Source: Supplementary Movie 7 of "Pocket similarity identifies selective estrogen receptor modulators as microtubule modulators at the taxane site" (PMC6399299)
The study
The authors ask whether selective estrogen receptor modulators (SERMs), drugs known for acting on the estrogen receptor, also affect microtubules, and test what they do to cultured human cells.

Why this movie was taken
It puts the live-imaging treatments next to each other. The cells are hTERT-RPE1, a non-cancer human epithelial line. Top row, left to right: DMSO (0.5%, solvent control), RAL (raloxifene), LAS (another SERM). Bottom row: 5C6 and 5C7 (both analogues of tamoxifen), OB7 (a SERM of the OBHS family). All compounds are at 50 µM, added with the dye 20–30 min before the first image. Red is YOYO-3, used to mark dead cells. Green is the second fluorescence channel; the text does not say what labels the cells green. Imaged with a 10x objective in an incubator at 37 °C. The printed clock runs from day 0, 0:00 to day 2, 4:00 (52 h over 14 frames, so probably 4 h apart). Scale bar 300 µm; each field 1.70 x 1.27 mm.

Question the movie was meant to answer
Do cell number, cell shape and cell death over about two days differ between the treatments and the control, and if so, when?

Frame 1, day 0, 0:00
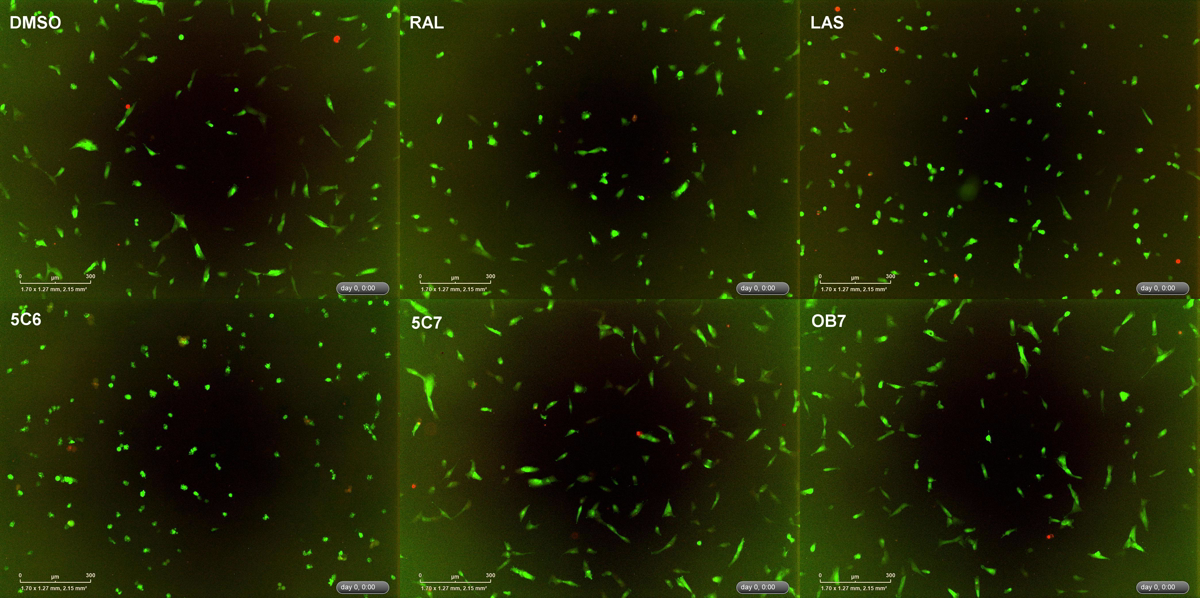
These hTERT-RPE1 cells are adherent epithelial cells, sparse enough here to have free substrate for spreading, crawling and dividing. Actin and focal adhesions normally provide their grip and traction, while microtubules support elongated, polarised shapes, carry cargo and build the mitotic spindle. The experiment asks whether SERMs disturb these functions at 50 µM; at that dose, effects need not involve the estrogen receptor. YOYO-3 enters only cells whose plasma membrane has failed, so it reports late death; the other label shows cell bodies, not microtubules.

The cells have already had 20–30 min of drug, so this is not an untreated baseline. With DMSO, 5C7 and OB7, many cells are spread into spindles or triangles with tapering processes, the shape of attached cells. With 5C6 and LAS, most are compact and round, and RAL cells are mixed, with many short or rounded. YOYO-3 marks only a few cells per field, slightly more in LAS, so most rounded cells still keep the dye out. They have probably retracted quickly, perhaps because microtubule loss can raise RhoA-driven contractility, as known from other cells. Membrane or metabolic stress, or uneven attachment before treatment, could look the same. Whether they respread, divide or become permeable will help separate these.

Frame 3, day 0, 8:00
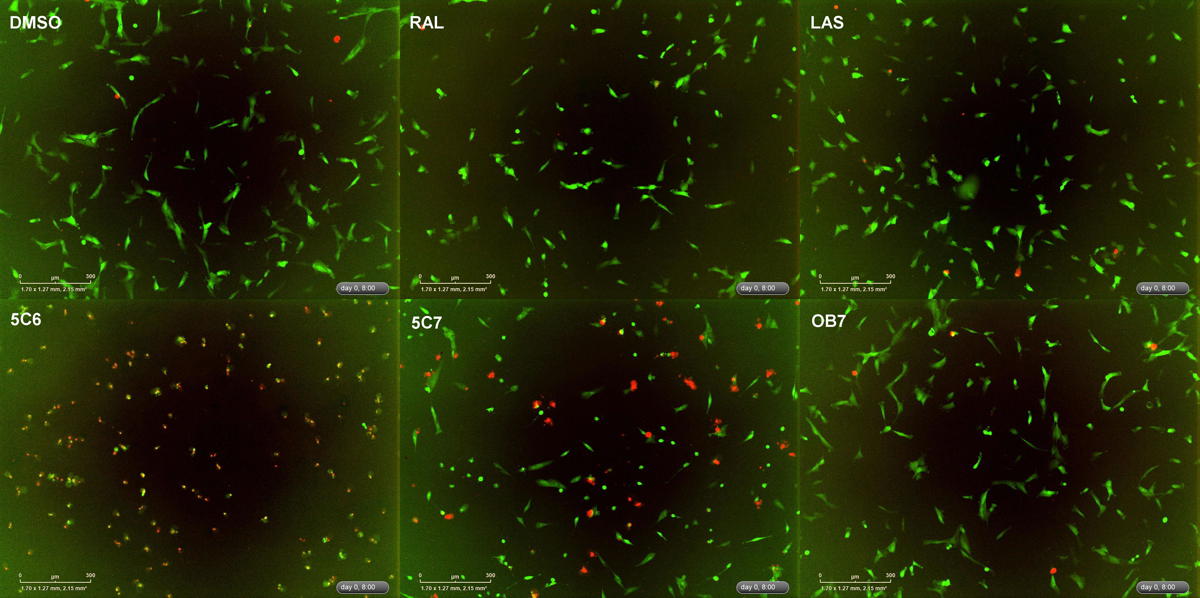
The compounds now separate by how cells die. In 5C6, about four in five cells had lost their membrane barrier by 4 h and essentially all by 8 h: the small compact bodies took up YOYO-3 roughly where they sat and never respread. Such early, whole-population death is too quick and uniform to depend on cells reaching mitosis. Direct membrane, lysosomal or mitochondrial damage is more likely; tamoxifen makes lysosomes leak in breast cancer cells, though at a lower dose and over days (PMC7999102), and the movie cannot identify the target.

5C7 cells die later and unevenly: few are YOYO-3-positive at 4 h, many at 8 h, alongside bright rounded cells and others still spread. The rounded cells may be retracting before death or arrested in mitosis by a damaged spindle.

LAS cells have mostly respread into short spindles and triangles, already by 4 h, so their early rounding was reversible. It may partly have been incomplete attachment, because DMSO cells also spread further in these first hours. RAL cells elongate somewhat, while DMSO and OB7 cells extend long processes, with little death in any of these four.

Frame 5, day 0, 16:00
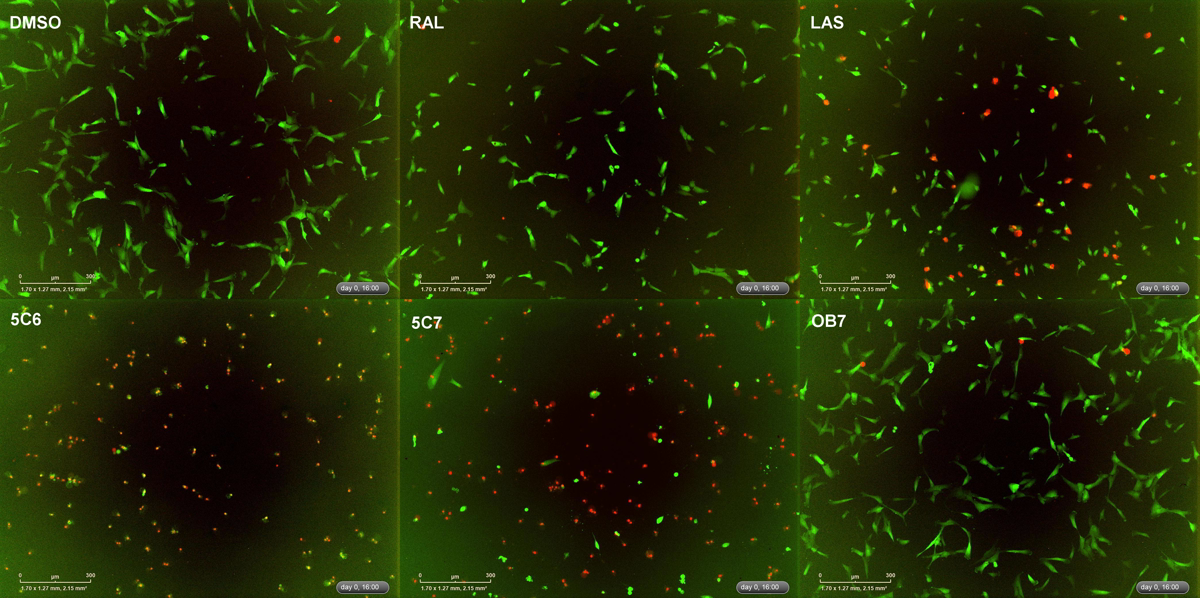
5C7 has now killed most of its cells. The rounded cells seen at 8 h have largely given way to small YOYO-3-positive bodies, with only scattered rounded or spread survivors. Rounding was therefore mostly a step towards death. Because RPE1 cells usually take about a day to cycle and these were not obviously synchronised, many probably died without reaching mitosis, so spindle arrest alone is an unlikely cause.

LAS cells respread but are now failing: a few more became permeable by 12 h and many more by 16 h, while many of the rest are short or compact. Respreading thus gave only temporary recovery. Such a delay could reflect gradual drug accumulation or exhausted stress responses.

DMSO and OB7 populations look denser, with long processes, consistent with division and migration continuing. RAL cells stay mostly impermeable but shorter and sparser, suggesting impaired spreading or growth without membrane failure. 5C6 shows no recovery.

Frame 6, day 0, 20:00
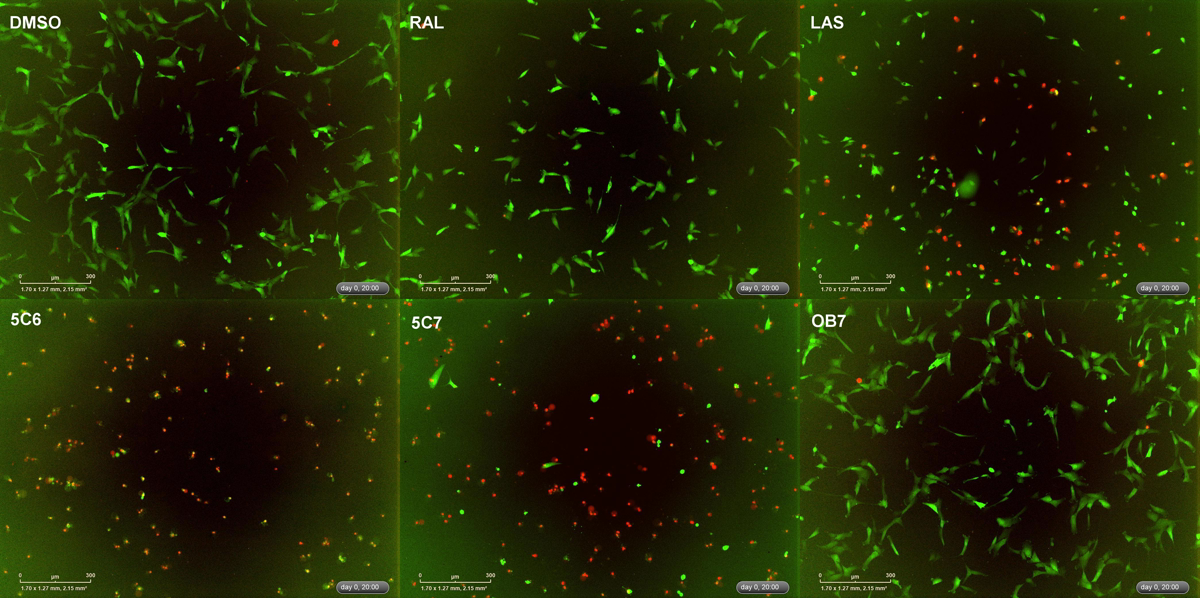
LAS cells are retracting further, and more of them are losing their membrane barrier. Many short spindles and triangles seen at 16 h are now compact or round but still exclude YOYO-3, while additional bodies have become permeable. Cells already dead at 16 h largely stay in place. The population thus seems to lose its spread shape before its membrane fails, and the staggered timing fits damage that builds to a different threshold in each cell. Weakened adhesion, microtubule loss or energy failure could each cause the retraction.

OB7 cells have rearranged so much in 4 h that few can be matched between frames, yet they keep long, often curved processes and few are permeable. They evidently retain working polarity and traction, as do DMSO cells. RAL cells also change position and several are clearly elongated, so they remain motile although sparser than the control. 5C6 is unchanged, and 5C7 keeps only a few impermeable, mostly rounded cells.

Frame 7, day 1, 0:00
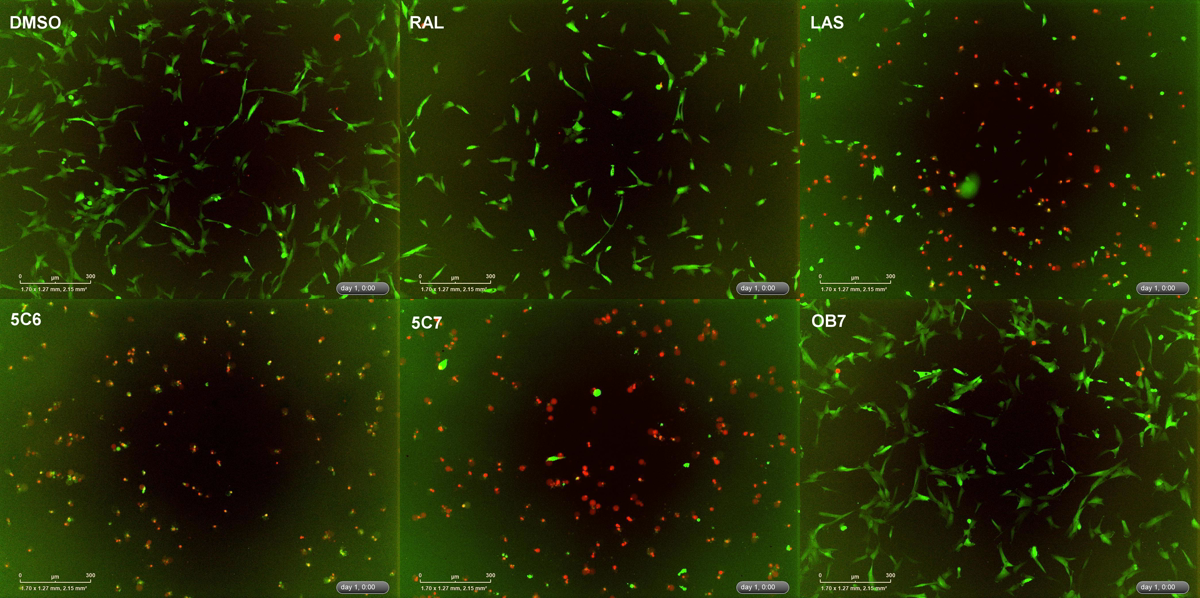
LAS cells are now passing from retraction to membrane failure. Many compact cells that still excluded YOYO-3 at 20 h have become permeable, and the number of dead bodies has about doubled in 4 h, so they now outnumber the intact cells, which are mostly small, with few still elongated. This supports the sequence of shape loss first, then permeability. Dead cells stay put, so the loss of intact cells is mainly death in place rather than detachment.

OB7 cells remain mobile and polarised. Their few dead bodies have shifted by roughly 40–100 µm in different directions, probably carried by crawling neighbours, and the population looks somewhat denser. A few bright, rounded cells, some in close pairs, may be dividing, but 4 h sampling cannot show mitosis directly. DMSO looks similar. RAL cells still move and elongate, with perhaps one new death, but remain sparse, which fits slowed proliferation better than killing.

5C7 has lost more of its last intact cells, and its dead bodies are starting to swell into rounder discs. Their total YOYO-3 signal rises as they grow, which defocus alone would not produce, so their chromatin is probably loosening as the corpses degrade. 5C6 is unchanged.

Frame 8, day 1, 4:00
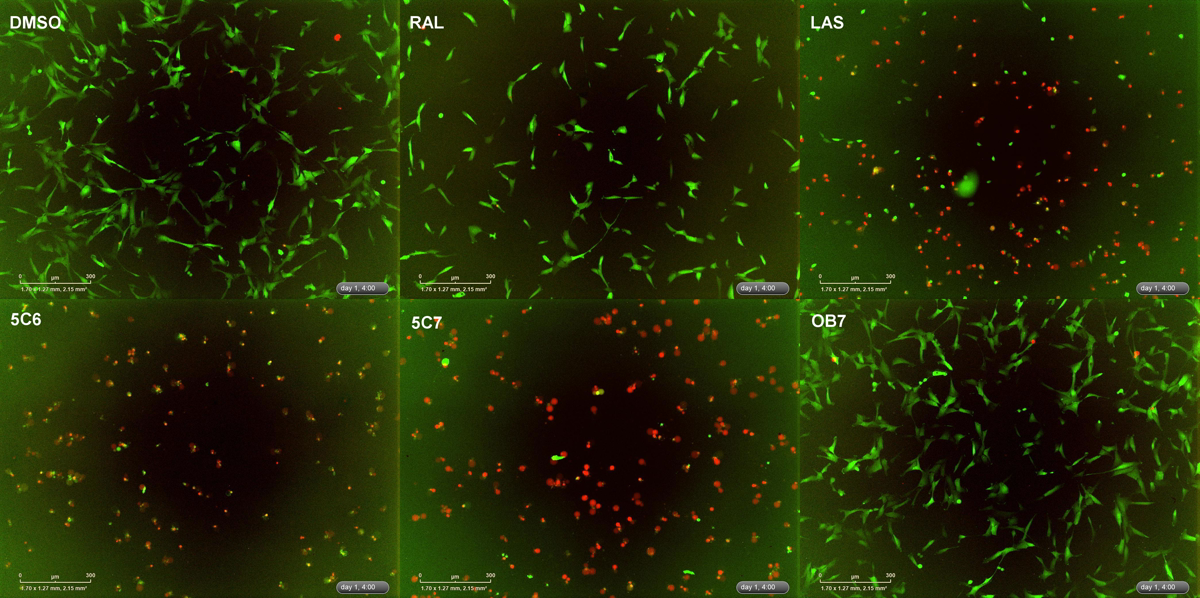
OB7 and DMSO populations keep expanding, with fuller fields after 28 h. In OB7, spread, multipolar cells now occupy much of the sparse centre and meet in small clusters, so migration and probably division continue. A few bright rounded or beaded bodies could be dividing or blebbing, but OB7 shows no clear rise in YOYO-3-positive cells. Two of its corpses have again shifted by tens of micrometres, probably dragged by crawling neighbours.

LAS cells continue to fail one by one: some compact cells that excluded YOYO-3 at 24 h take it up almost exactly where they sat, direct support for shape loss before membrane failure. Hardly any remain elongated.

RAL cells move, and several look longer or broader, so spreading has partly recovered, yet they remain sparser than DMSO. In 5C7, one of the last bright cells now appears to be admitting dye, and the corpses swell quickly, from about 13 to 19 µm across in these 4 h, as would happen if condensed chromatin loosened inside a failed nucleus. 5C6 is nearly unchanged.

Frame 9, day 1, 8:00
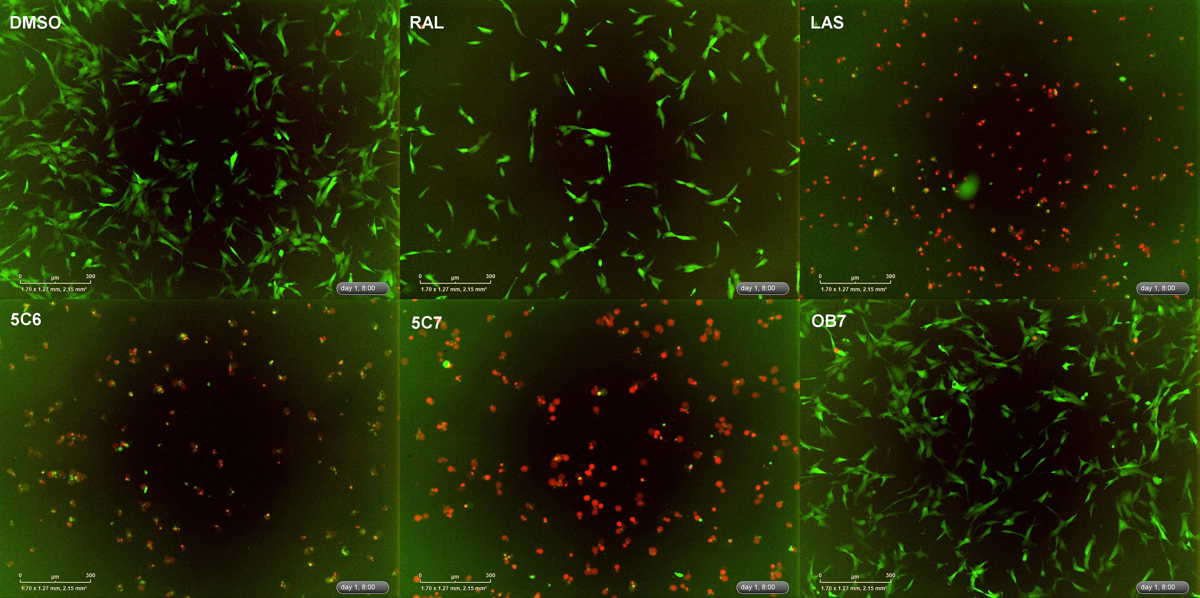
LAS has nearly completed its killing. Several compact cells that kept YOYO-3 out at 28 h are now permeable at almost the same spots, and only a few intact cells remain, so even the most resistant cells mostly gained only extra hours.

OB7 cells have crawled into tighter groups and curved, aligned streams, leaving other substrate barer. Contact guidance between neighbours probably contributes, and this needs working polarity and traction. The bright beaded body seen at 28 h left no YOYO-3-positive corpse, so it was probably not dying. Close pairs of small, bright rounded cells could be daughters finishing division, although blebbing remains possible. At most one more OB7 cell has become permeable.

DMSO cells are also fuller and extended. RAL cells keep moving and elongating without clear new death, but remain sparse, still favouring impaired proliferation over killing. In 5C7, an elongated survivor has been replaced by a permeable body, leaving very few intact cells. 5C6 corpses are beginning to broaden and pale, with no more dye in total, so they appear to be spreading out as they decay.

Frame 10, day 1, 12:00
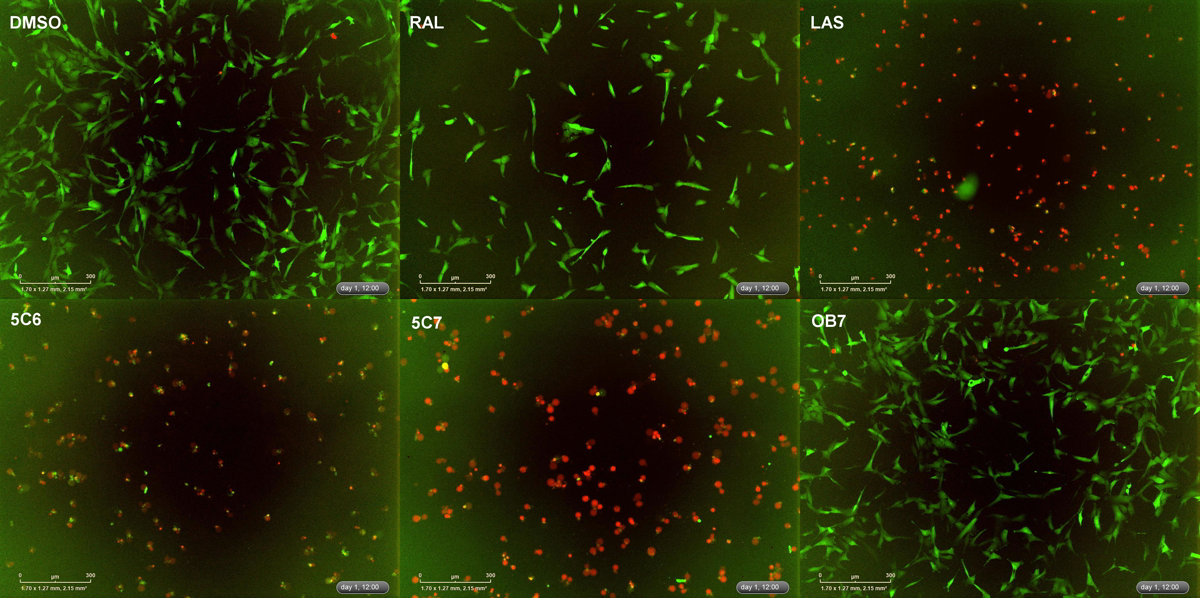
DMSO cells continue to remodel how they contact one another. Many have moved or reshaped since 32 h and now join in long, curved chains around bare substrate, suggesting that they crawl, meet and align along one another, probably through actin traction and contact guidance. Most of their few YOYO-3-positive bodies persist at the same sites, while one has shifted by about 60 µm, probably dragged by neighbours. Background death remains low in the control, and OB7 likewise keeps rearranging into aligned groups.

RAL cells are still motile and almost free of dye, and several are now thin and very long, around 200 µm. Such polarity argues against wholesale microtubule loss at this stage, but not against subtler changes, and the population remains far sparser than DMSO.

In 5C7, a conspicuous round cell that excluded YOYO-3 at 32 h has admitted it in place, again rounding before membrane failure. LAS has hardly any intact cells left to kill, and 5C6 corpses go on broadening and paling.

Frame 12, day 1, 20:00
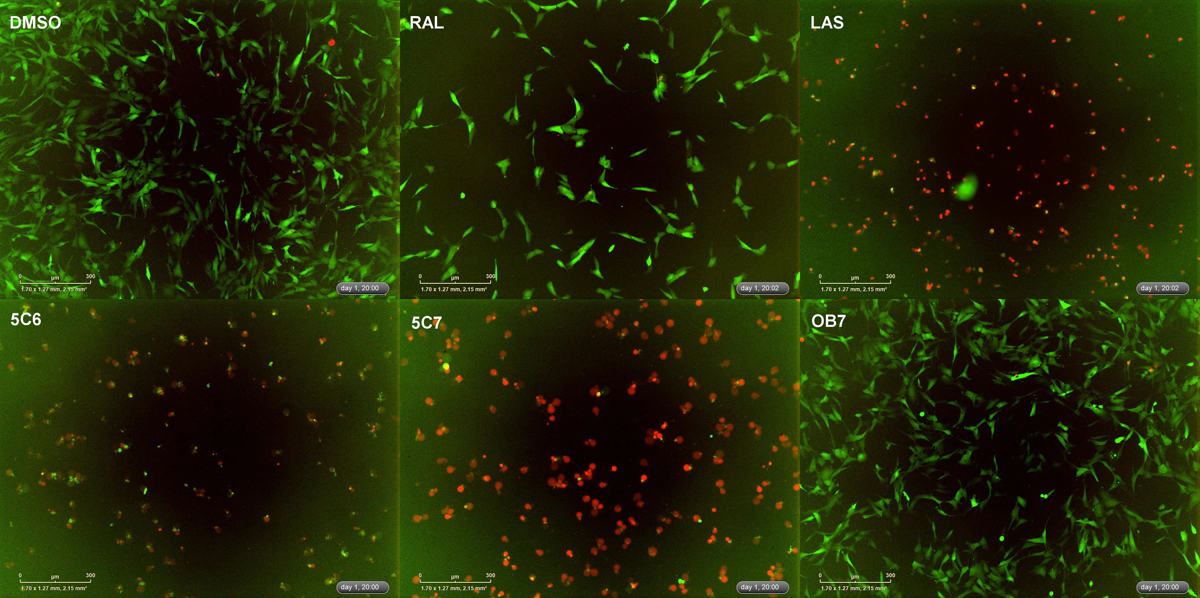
DMSO and OB7 populations are still expanding, and OB7 now offers better evidence of division. At 40 h, two close pairs of small, bright, rounded OB7 cells lie at the inner edge of the population. By 44 h both pairs are gone without leaving YOYO-3-positive corpses, so they were probably daughters that respread rather than dying cells. New rounded cells and pairs appear elsewhere, and the sparse centre keeps filling. This argues against a sustained mitotic block by OB7, though 4 h sampling shows no spindle.

One bright OB7 cell travels roughly 200 µm, apparently with a YOYO-3-positive body on or beside it. It may be dragging or engulfing debris, since RPE cells can be phagocytic.

RAL cells still crawl: thin, elongated ones have moved or become shorter and broader, and small groups form. Their number barely rises and almost none die, which keeps impaired proliferation the favoured reading.

In LAS, a rounded holdout deforms and is no longer recognisable as intact. 5C6 and 5C7 show only persistent corpses.

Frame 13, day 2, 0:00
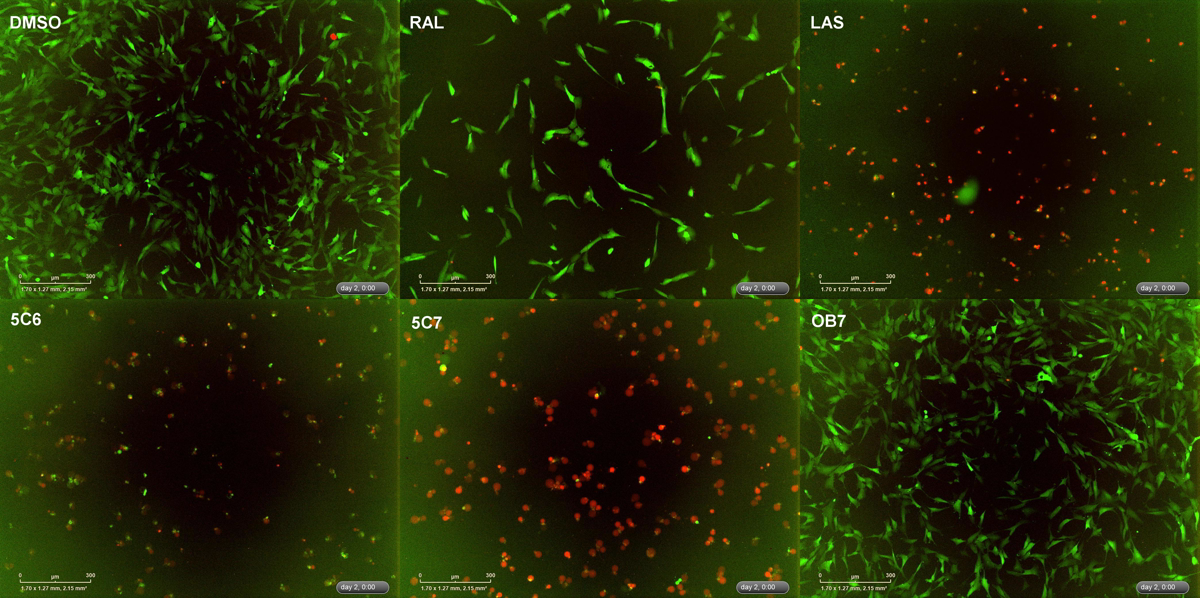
OB7 cells keep dividing and filling the sparse centre, as do DMSO cells, so neither population shows arrest by 48 h. One single round OB7 cell at 44 h is replaced at almost the same spot by a tight pair, probably daughters, though neighbours could have moved in. The other close pair near the centre has gone, with only spread cells there and no YOYO-3-positive corpse. Together these favour completed mitosis, which needs a working spindle.

The bright OB7 cell that carried a YOYO-3-positive body has moved about 100 µm and broadened. The body remains near the old site, so my engulfment suggestion now looks less likely than passing contact. This cell has kept a single dark, round hole, roughly 8–14 µm across, in every frame since 16 h while crawling and changing shape, so the hole is probably a lasting vacuole that excludes the cell label, not a fold.

RAL cells have rearranged into thin processes and end-to-end chains, still nearly free of YOYO-3. Polarity and motility therefore persist at 48 h, while number remains low. LAS, 5C6 and 5C7 show no recovery.

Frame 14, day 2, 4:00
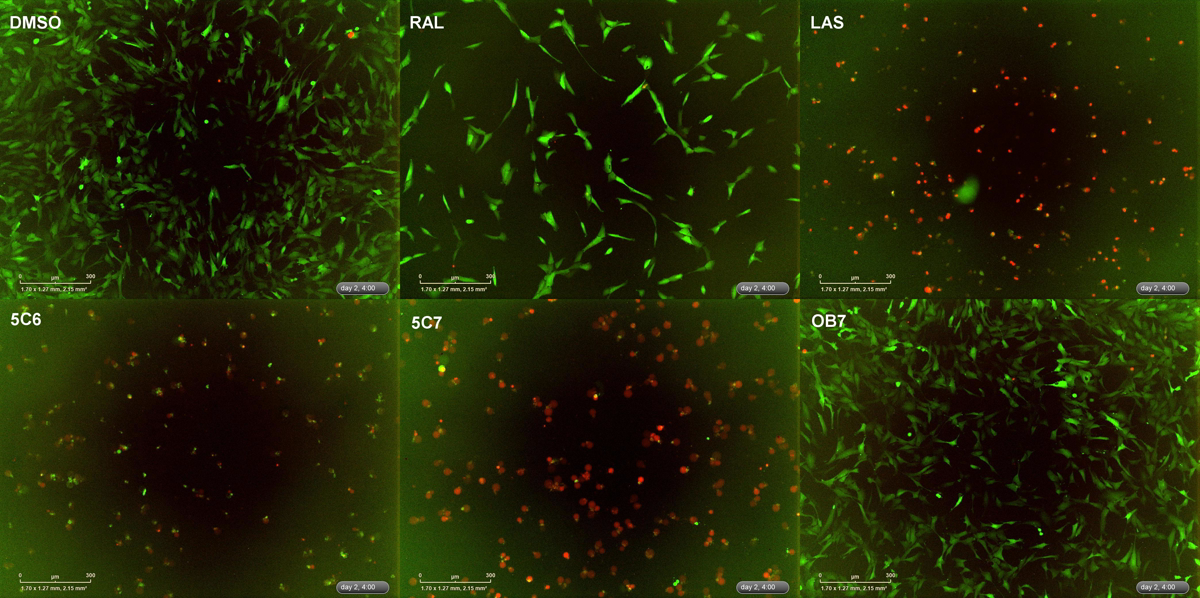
OB7 and DMSO cells are still crawling and proliferating at 52 h. A close pair of small rounded OB7 cells seen at 48 h has gone without leaving a YOYO-3-positive corpse, while other rounded cells and pairs appear elsewhere. This again fits daughters respreading, though migration could confuse their identities. The bright OB7 cell with the long-lived hole has probably moved about 70 µm and narrowed into a wedge, still with dark, vacuole-like areas inside it and still keeping YOYO-3 out, so the vacuole has not led to its death.

RAL cells have reshaped and re-formed their chains, some drawing out very long, thin processes. No RAL cell is clearly newly permeable; their most obvious YOYO-3-positive body is an old one that travels with the cells of a chain. The sparse population still points to slowed proliferation.

LAS, 5C6 and 5C7 corpses stay in place, although many are fading as they decay. Overall, 5C6 killed mostly by 4 h and completely by 8 h, 5C7 mostly by 16 h and LAS by about 32 h. Microtubules are not visible here, so death and shape alone cannot establish whether they are the target.

